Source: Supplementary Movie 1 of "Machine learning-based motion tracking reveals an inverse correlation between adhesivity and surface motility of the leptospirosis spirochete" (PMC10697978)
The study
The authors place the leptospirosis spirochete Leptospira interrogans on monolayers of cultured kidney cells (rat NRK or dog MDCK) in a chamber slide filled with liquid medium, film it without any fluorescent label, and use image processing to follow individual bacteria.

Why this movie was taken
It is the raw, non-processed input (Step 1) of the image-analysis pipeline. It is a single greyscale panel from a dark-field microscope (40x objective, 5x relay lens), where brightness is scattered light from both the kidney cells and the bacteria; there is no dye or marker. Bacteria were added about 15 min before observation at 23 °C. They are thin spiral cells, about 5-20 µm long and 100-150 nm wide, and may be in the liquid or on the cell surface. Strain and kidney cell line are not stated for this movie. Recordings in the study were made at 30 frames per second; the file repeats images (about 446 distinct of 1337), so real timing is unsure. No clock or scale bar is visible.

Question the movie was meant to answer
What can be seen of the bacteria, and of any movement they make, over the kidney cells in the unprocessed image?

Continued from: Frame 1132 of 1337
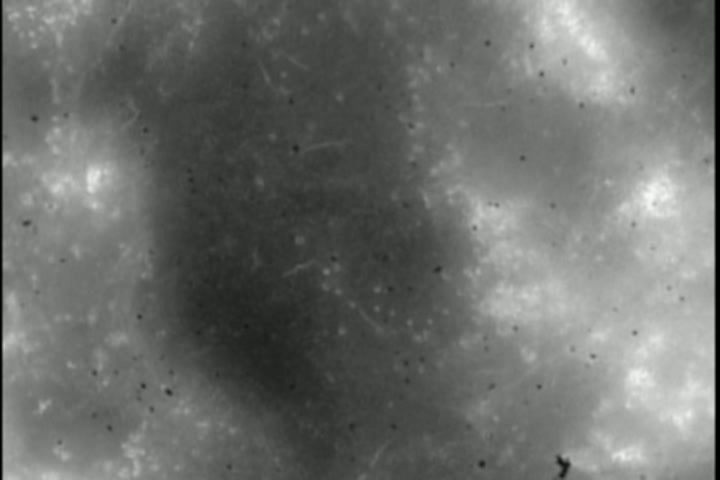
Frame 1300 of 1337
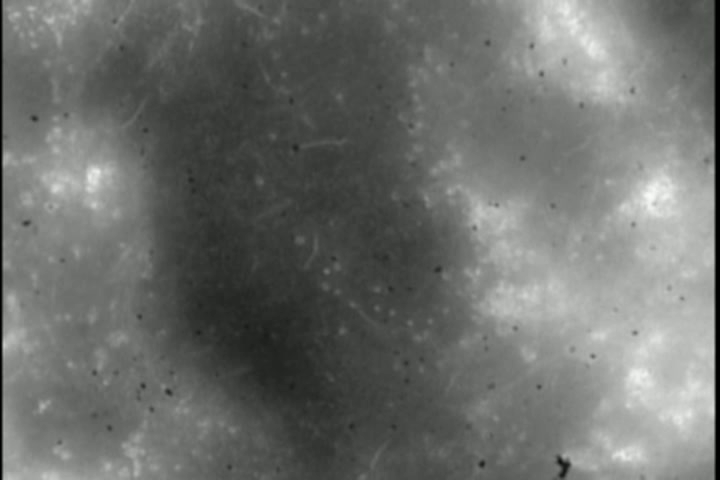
Leptospires near the granules keep bending and swinging about nearly fixed spots, as expected if flagellar torque continues while part of the body is held by the kidney cell or drags on it. The rod that had been running reaches a granule cluster beyond the upright cell, curls around it into a nearly closed ring and holds there for most of the interval, then is gone shortly before the end. So a persistent run can also give way to a temporary hold. The diagonal cell beside the other granule cluster first curls its far end into a hook, with little net travel. It then straightens, swings steeply upright and finally shifts by about half a length, ending slightly bent. That order suits pivoting on a weak contact that gives way late, although a switch in flagellar rotation could also unbend it.

At the opposite granular edge, the kinked cell sharpens its bend, then opens into a shallow curve without leaving, another case of shape change without travel. A faint, defocused leptospire in the weakly scattering area slowly tilts from nearly flat to diagonal while shifting about one length, probably at another height.

The nearly flat leptospire above it, the upright cell and the diagonal rod keep their places, so bulk flow is still unlikely. Crawling remains unproven.

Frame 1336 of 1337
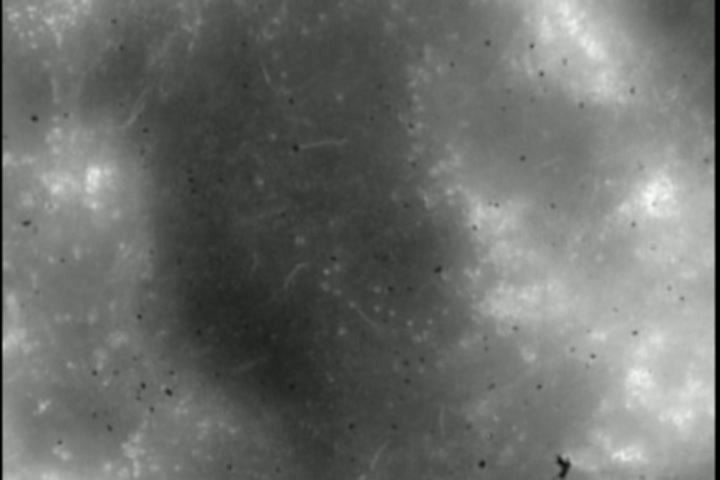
Leptospires end the recording as they began it, moving independently over the kidney cells, with brief holds probably limiting how far each gets. The cell beside the granule cluster first swings from nearly upright to diagonal through a shallow S shape. It then creeps along its axis, by most of a length in all, and ends as an arc. Pivoting before creeping suits flagellar torque working against a partial grip that slips.

The cell at the opposite granular edge straightens with little travel. A second leptospire glides in from the granular background as a straight rod, bends as it passes the bright granules and comes to lie alongside the first, so the two end side by side, although overlap does not prove contact. The defocused cell in the weakly scattering area tilts back toward flat and shifts slightly, so it is still active, probably at another height.

The nearly flat leptospire and the diagonal rod stay put, so bulk flow cannot explain the movement. The unprocessed movie thus shows travel, reversal, pivoting and holding, but does not separate crawling from near-surface swimming.

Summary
Leptospires are thin, flexible helical cells that, from other work, are driven by one periplasmic flagellum near each end. Over these kidney cells they behave as self-powered movers with intermittent holds. Times are frame numbers because the real timing is uncertain. By frame 79 one cell had travelled and stopped while neighbours stayed put. By 133 another had run four to five lengths past stationary cells; soon after, it hooked its leading end, reversed without turning and ran to a granule group (223). By 304, cells at the granules had left, reversed and run again. Shuttling (370) gave way to sustained runs and crossings without dragging (418–541). The most repeated behaviour is back-and-forth: one upright cell passes nine times between the same two sites about one length apart, from about 223 to 920, then holds to the end. Grip seems graded: the leptospire first called firmly held stayed until just after 304, slid back and forth along its axis several times, and held again from 892. Pivoting, reversal and brief runs continued to 1336. The balance between flagellar torque and reversible adhesion probably sets how far each cell goes, but neither is resolved.

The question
The movie answers partly. Individual unlabelled leptospires can be seen as slender rods, arcs, hooks and even a ring, best over the weakly scattering area. They travel (133, 418, 1132), reverse without an evident U-turn (223, 304, 541), pivot or bend in place (622, 1300) and hold (the diagonal rod among the granules, from 304 to 1336). Neighbours behave differently at the same time, so bulk flow cannot explain the motion. The movie does not show whether a mover is crawling or swimming just above the cells, nor the flagella or adhesion themselves. Identities are lost against granular, strongly scattering cells or out of focus, and uncertain timing prevents speed estimates.

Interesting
First, cells return to places they have left. The upright cell and the first "firmly held" cell each shuttle between two fixed spots. On kidney cells, other work found leptospires that crawl persistently and others that reverse often and gain little ground (PMC7419657); reversals also increase when one end enters a gel (PMC7434897). Local adhesive patches, or an obstacle at each end, could cause the turning points. I am confident of the shuttling, not of its cause. Mapping turning points on kidney cells and on uniformly coated glass would test it.

Second, hold times vary widely. The rod that reversed through the granules by 304 then held there to 1336, while other holds were brief. Several adhesins, or different patches of host surface, could give different grip lifetimes. I am confident of the change and unsure of the cause. Dwell times of adhesin mutants would test it.

Third, leptospires crossed without dragging or stopping one another for long (133, 478–541), and bent deeply without travelling (844, 1300), perhaps because they lay at different heights and because torque continued during a partial hold. I am confident in the crossing, not in contact, and moderately sure of the torque. Three-dimensional imaging of two differently labelled populations would settle the first, and beads on the outer membrane or a paralysed flagellar-motor mutant the second.

